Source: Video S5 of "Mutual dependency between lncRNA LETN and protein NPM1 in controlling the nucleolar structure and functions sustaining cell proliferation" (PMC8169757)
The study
The authors work on a human long non-coding RNA, LETN, and on NPM1, an abundant protein of the nucleolus, in cancer cells. They test whether and how the two are related, using imaging, binding assays, knockdown and overexpression.

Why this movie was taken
It is one of several live-cell examples following both molecules in the same cells. HUH7 human liver cancer cells were co-transfected with three plasmids: NPM1 fused to mCherry (red), LETN carrying MS2 tags, and an MS2-GFP fusion protein that marks the tagged RNA (green). Both molecules are therefore exogenously expressed. Confocal imaging began 24 h after transfection. Four panels show the same field: top left, all channels merged ("All"); top right, green ("EGFP"); bottom left, red ("mCherry"); bottom right, transmitted light ("TD"). The methods give one image every 15 min for up to 12.5 h; no clock is visible in the frames seen, and the file's 61 frames do not fit those figures exactly, so its timing is unsure. Scale bar 10 µm.

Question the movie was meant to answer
Where are the tagged RNA and NPM1 in living cells, and how do their distributions compare over time?

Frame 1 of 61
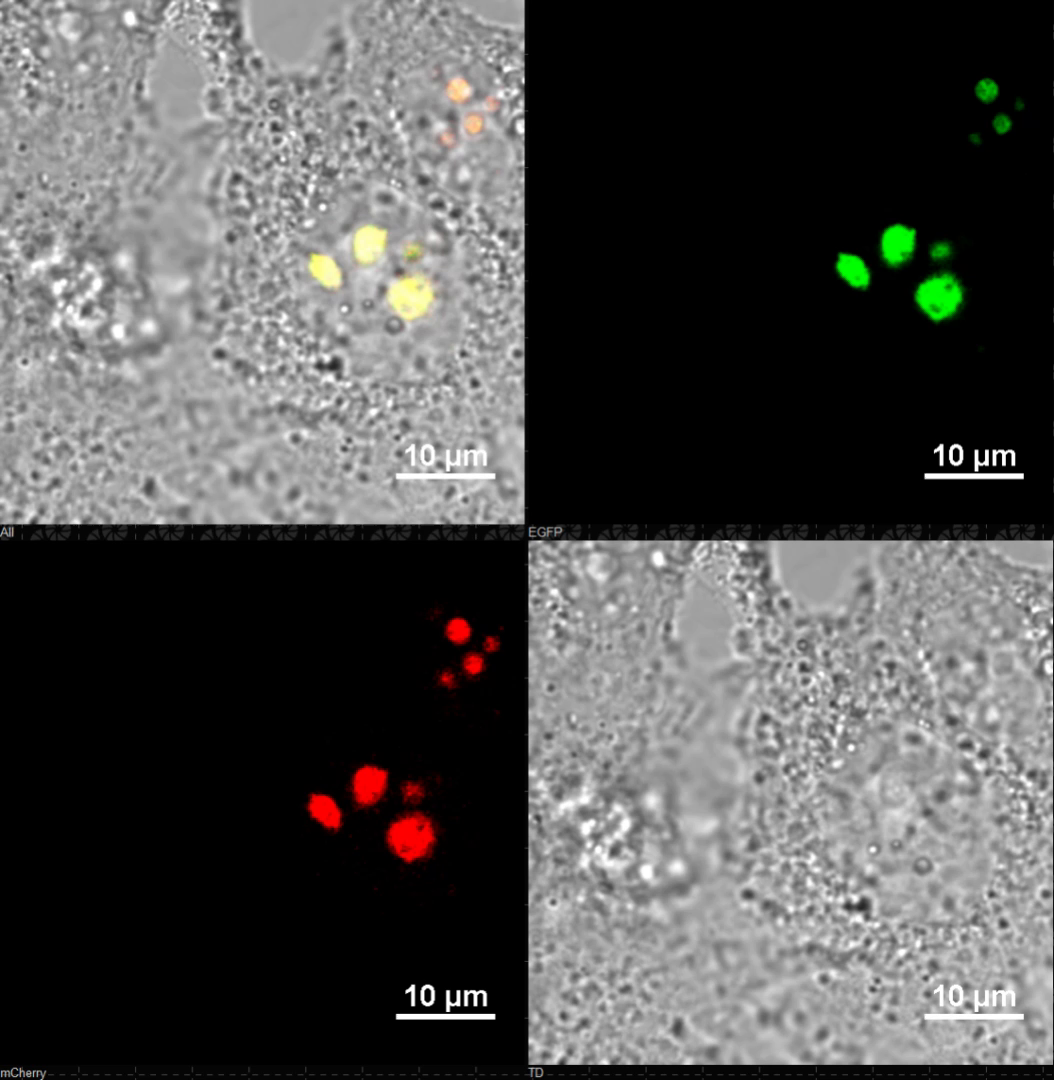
These liver cancer cells are in interphase, and both NPM1-mCherry and MS2-GFP, the reporter for tagged LETN, are concentrated in the same nuclear bodies, almost certainly nucleoli. Nucleoli make ribosomes: rRNA is transcribed and processed in the inner layers, and subunits assemble in the outer granular component. From other work, NPM1 forms pentamers that bind rRNA and arginine-rich proteins, helping that outer layer behave as a condensate whose molecules exchange with the nucleoplasm. The experiment asks whether an added lncRNA shares this compartment and stays with NPM1 over time.

The central cell's nucleus, a smoother area ringed by granular cytoplasm, holds three strong bodies, the largest about 5 µm across, and one faint one, perhaps partly out of the focal plane. Its nucleoplasm is nearly dark in both channels, so most detectable signal is nucleolar. Small NPM1-poor pits in the largest body could be inner nucleolar regions, though near-saturated signal hides finer structure. The neighbour's smaller bodies also carry both markers, with relatively less MS2-GFP, probably reflecting uneven plasmid uptake. Other cells show no signal, presumably untransfected. Overlap shows shared location, not binding, and MS2-GFP alone cannot separate tagged RNA from unbound coat protein.

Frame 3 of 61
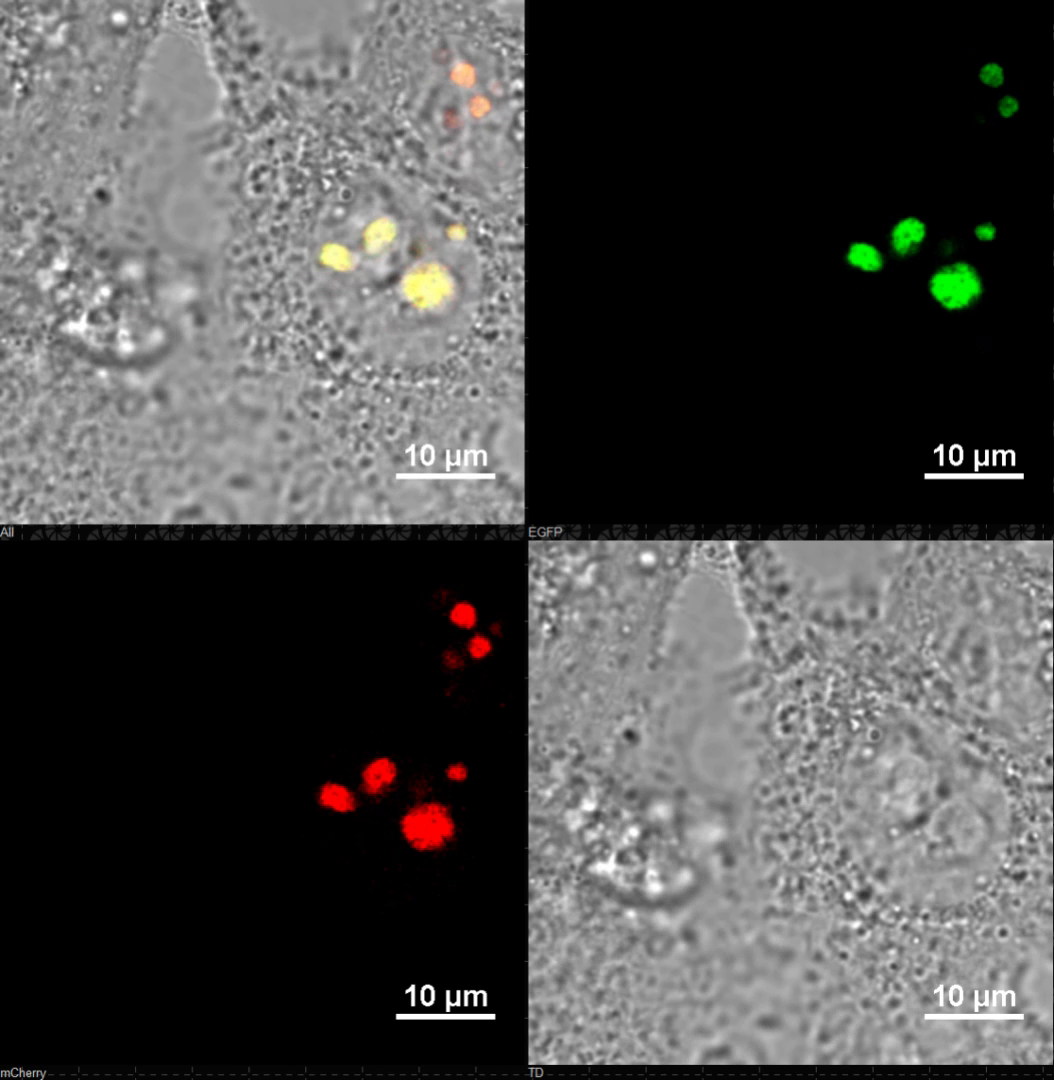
The central cell keeps NPM1-mCherry and MS2-GFP together in its three main bodies, so both markers stay in the same compartment while the nucleus shifts slightly. In transmitted light the nucleus is now sharper, and rounded, dense outlines coincide with the largest body and one other, strengthening their identification as nucleoli.

A small body near the nuclear edge, faint at first, brightens in both channels while the faint one beside the largest nucleolus fades. The two are briefly present together, so this is not one body migrating. Most likely small nucleoli are entering and leaving the optical section as the nucleus tilts or focus changes; two of the neighbour's small bodies dim as well. Assembly and dissolution are possible but would need a z-stack to show. Either way, the two markers change in parallel, as expected if they occupy the same bodies, whether or not they bind.

The main nucleoli neither fuse nor divide. Their mottling and uneven edges vary between frames, so they do not show reorganisation.

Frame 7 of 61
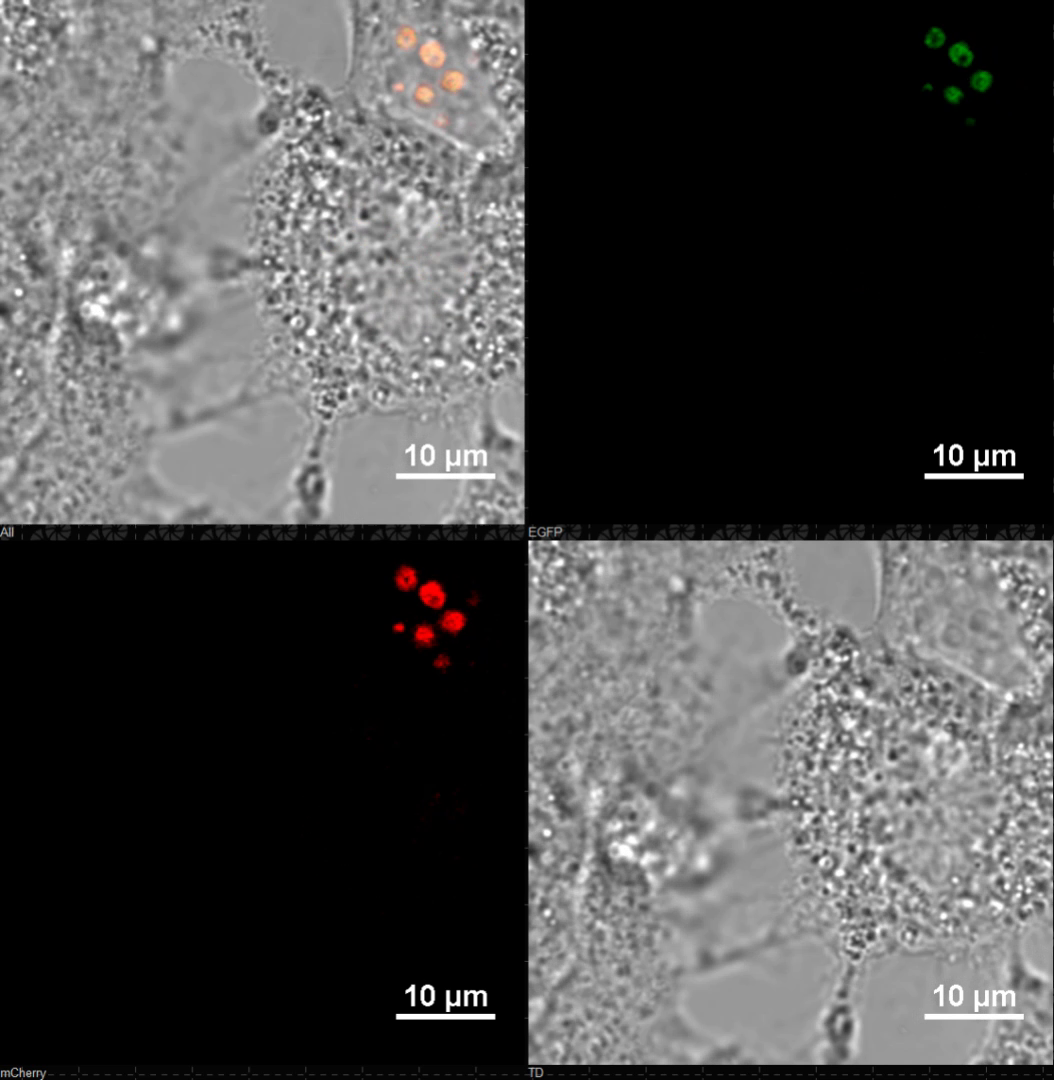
The central cell's nucleoli come apart, and NPM1-mCherry and MS2-GFP leave them together while the cell body contracts, opening gaps beside it and leaving thin tethers. The largest nucleolus first widens from about 5.5 to 7 µm by frame 5, and of its two smaller neighbours one draws into a tail toward the other until a single rounder body remains. That suggests liquid-like coalescence, though a changing section could contribute. In frame 6 NPM1 falls by about a third and MS2-GFP by about half, and a haze of NPM1, with fainter MS2-GFP, fills a nucleus-sized area around the nucleoli. By frame 7 less than 1% of either signal remains. Release into the nucleoplasm explains the haze better than a nucleus sliding out of focus.

Entry into mitosis would explain this. In other cells, CDK1 activity shuts off rRNA transcription and disperses NPM1 as the cell rounds. But no condensed chromosomes are visible, so stress or early death also remains possible.

The neighbour keeps both markers, arguing against general bleaching. More of its nucleoli enter the section, several with paler centres in both channels, consistent with enrichment in the outer granular component.

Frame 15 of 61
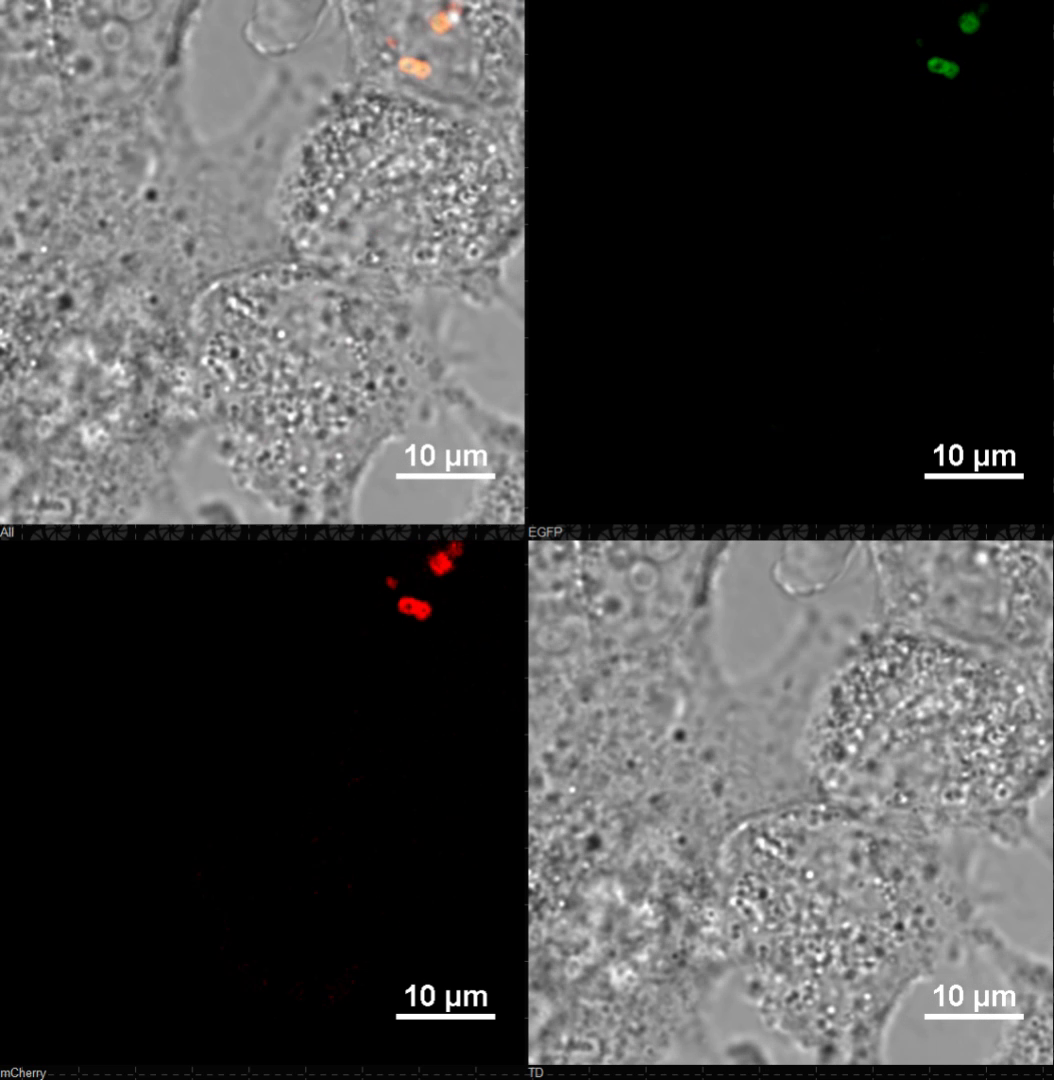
The central cell completes mitosis, settling the earlier question: its markers vanished as nucleoli disassembled on mitotic entry, and stress or death is now unlikely. The cell rounds up on retraction fibres, and a granule-free bar across its middle marks the metaphase plate. Within about two frames it splits perpendicular to that bar, and the two daughters then flatten and respread. NPM1-mCherry and MS2-GFP form no bright bodies in either daughter, with at most a trace of NPM1 in the lower one. Both markers are probably diluted through the cell, below the display threshold. In other cells, NPM1 partly coats mitotic chromosomes and returns to nucleoli through prenucleolar bodies as rRNA transcription resumes; neither step is visible here.

The interphase neighbour keeps both markers while its nucleus moves. Two of its nucleoli come together into a two-lobed body with separate pale centres, suggesting contact and perhaps early coalescence, though overlap in depth is possible.

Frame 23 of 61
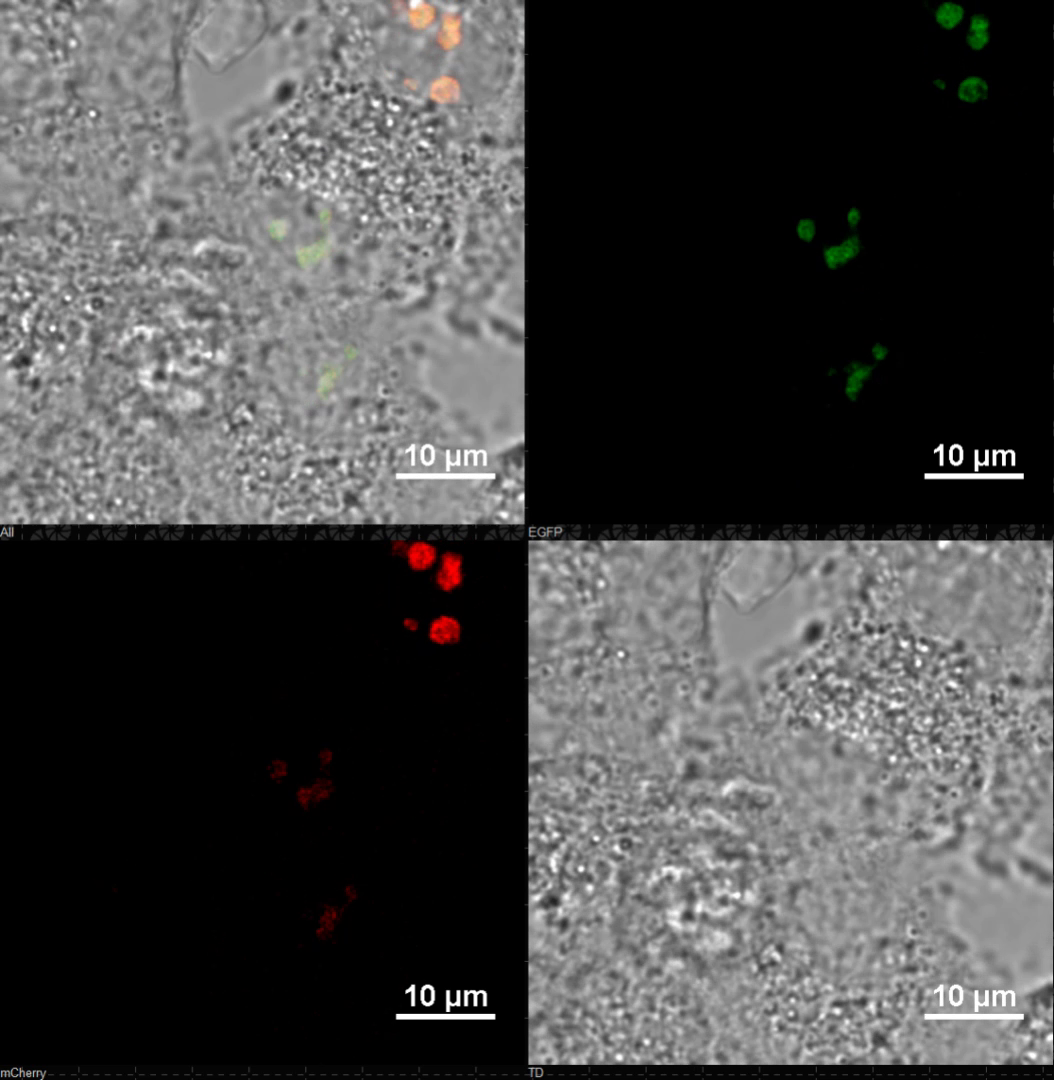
Both daughters rebuild nucleoli as they enter G1, and NPM1-mCherry and MS2-GFP return to them together. Flecks of both markers appear in frame 16, and by frame 17 small bodies carrying both lie in each daughter's smooth nuclear area and then brighten. In other cells, RNA polymerase I transcription resumes as anaphase ends, nucleoli form around individual organisers, and these coalesce (PMC8015717). The lobed shapes fit that, but individual fusions are not resolved here. The nearly synchronous return suggests a shared cell-cycle cue.

MS2-GFP then builds up faster than NPM1. Its displayed ratio to NPM1 climbs to about 1.2 in the lower daughter and 1.7 in the upper, whereas the mother held 0.8-0.9 before mitosis and the neighbour stays near a third. Inherited plasmid dose alone would not lift the daughters above their mother, so faster loading or synthesis of the RNA reporter is possible. Matched timing still does not show binding, or which molecule arrives first.

Sparse mCherry specks without MS2-GFP line the outer margins of both daughters around frames 16-18 and then thin out. They could be NPM1 not yet imported, or autofluorescent granules.

The daughters spread further, their granules gathering on the sides facing away from each other. In the neighbour, the two-lobed nucleolus rounds into one body, strengthening the case for liquid-like coalescence.

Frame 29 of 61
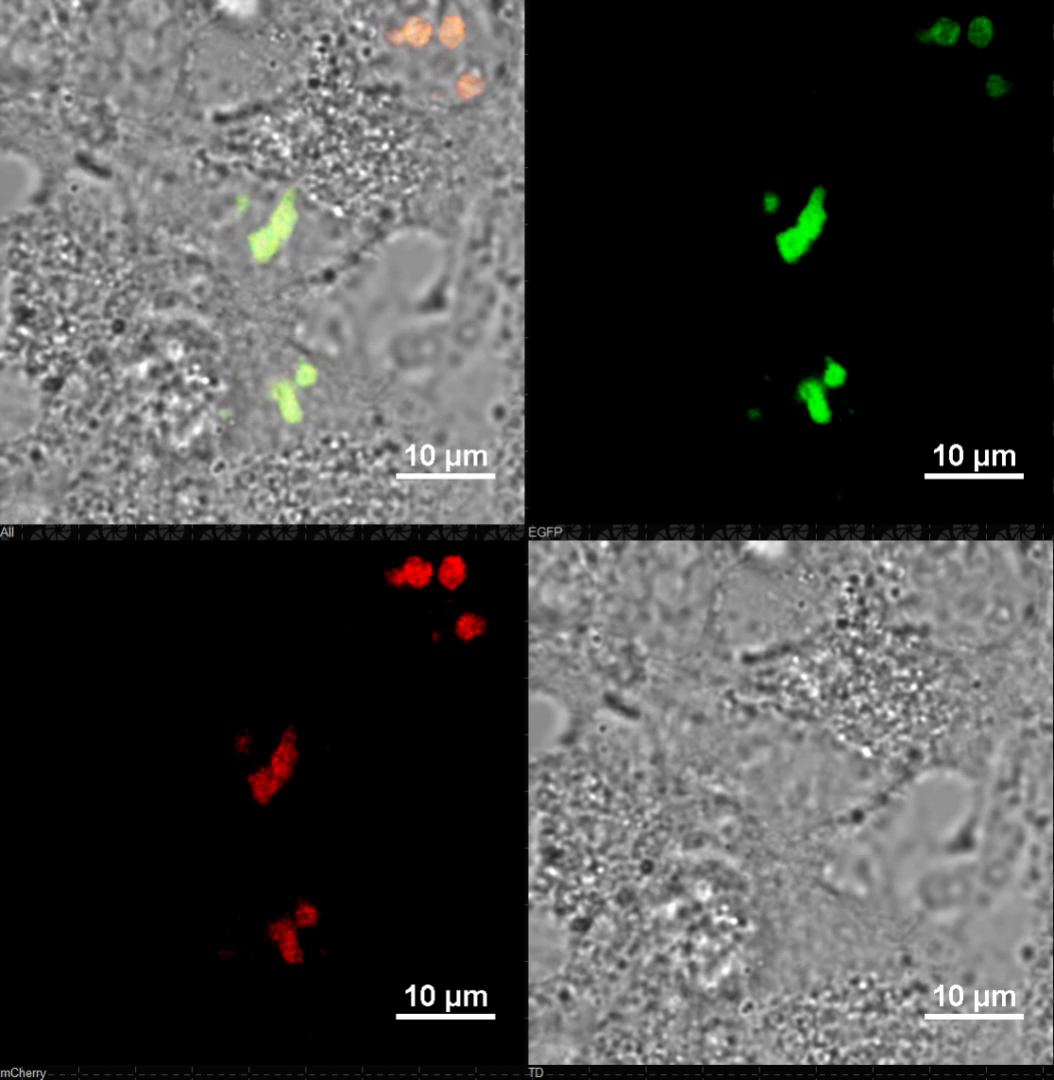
Both daughters enlarge their nucleoli as G1 proceeds, and these keep accumulating NPM1-mCherry and MS2-GFP in the same bodies. Both signals rise four- to six-fold over the interval, in parallel in the two sisters. The interphase neighbour dips and returns to about its starting level in both markers, so a general gain change is unlikely. Resumed rRNA transcription probably supplies more RNA for NPM1 to assemble around. Continued nuclear import and fresh plasmid-driven synthesis could add to the signal, with flattening into focus a smaller contributor.

In the upper daughter, the small nucleolus beside the irregular one becomes continuous with it, forming an elongated body about 8 µm long, while a third stays separate. This suggests coalescence, but the body does not round up; attachment to rDNA-bearing chromatin probably slows relaxation. The lower daughter keeps an elongated nucleolus touching a rounder one, and a faint outlying body appears from frame 27, possibly by entering the section.

MS2-GFP still runs ahead. Its displayed ratio to NPM1 peaks near 1.9 in the upper daughter and 1.7 in the lower around frames 26-27, while almost nothing is clipped, and then begins to fall as NPM1 starts to catch up.

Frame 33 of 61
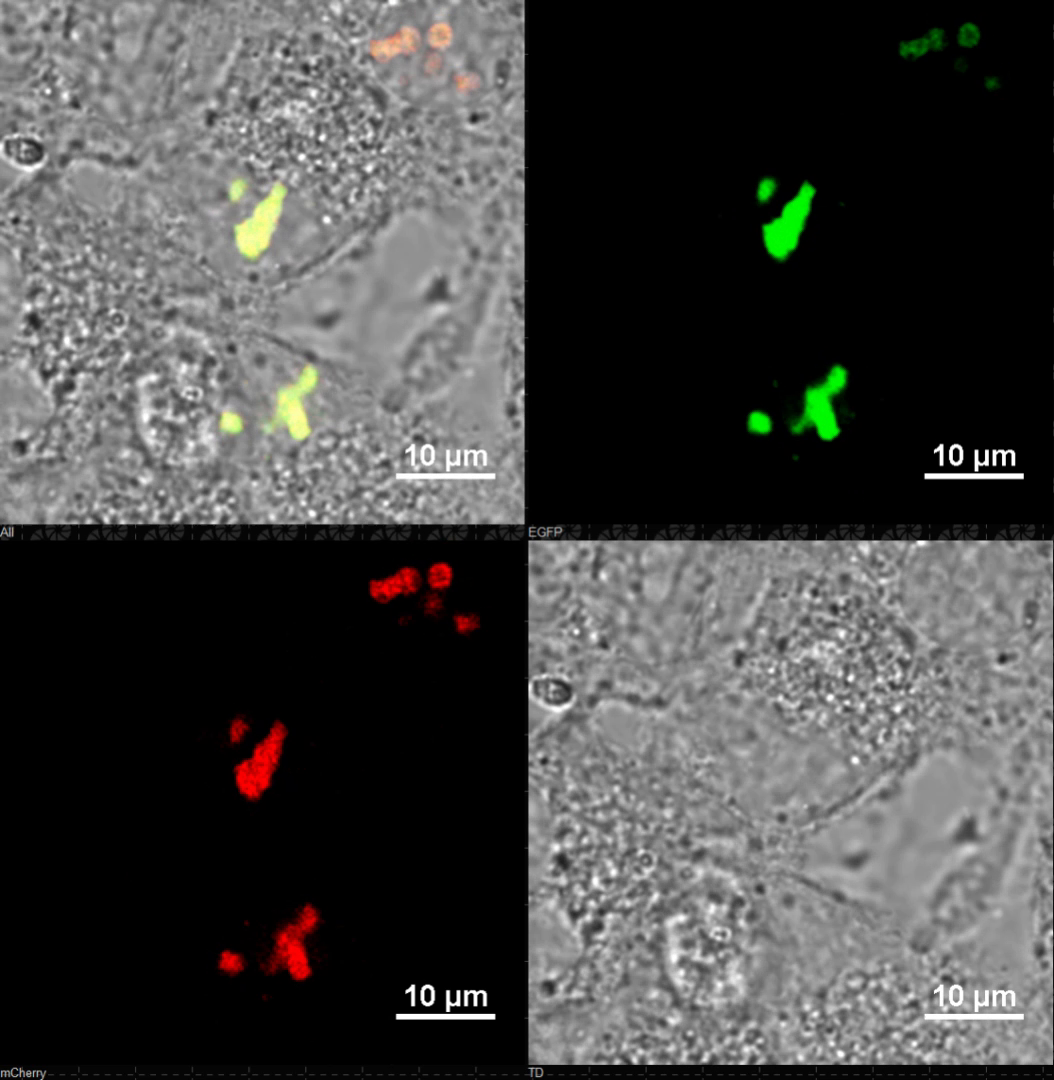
Both daughters keep building their G1 nucleoli, and NPM1-mCherry now catches up with MS2-GFP. NPM1 roughly doubles in each daughter while MS2-GFP rises less. Clipping of MS2-GFP in the brightest bodies exaggerates this but does not create it: in unclipped areas the ratio falls from about 1.8 to 1.25, and the small outlying nucleoli, hardly clipped, shift the same way. Slower recovery of NPM1, through later synthesis or recruitment, would give this order, as would a burst of reporter that levels off.

In the lower daughter, the rounder nucleolus becomes continuous with the elongated one by about frame 31, giving a branched body with a fainter side arm. Its outlying body strengthens in both markers through frame 33. Growth and coalescence are likely, but a focal shift probably contributes: cell borders sharpen, and the neighbour's nucleoli change unequally, one shrinking while a faint one appears. The upper daughter's elongated nucleolus thickens at one end but still does not round up, consistent with tethering to rDNA chromatin or slow relaxation.

The neighbour's round nucleolus shows a rim around a paler centre in both markers, again fitting outer-layer enrichment. Shared layering still does not demonstrate binding.

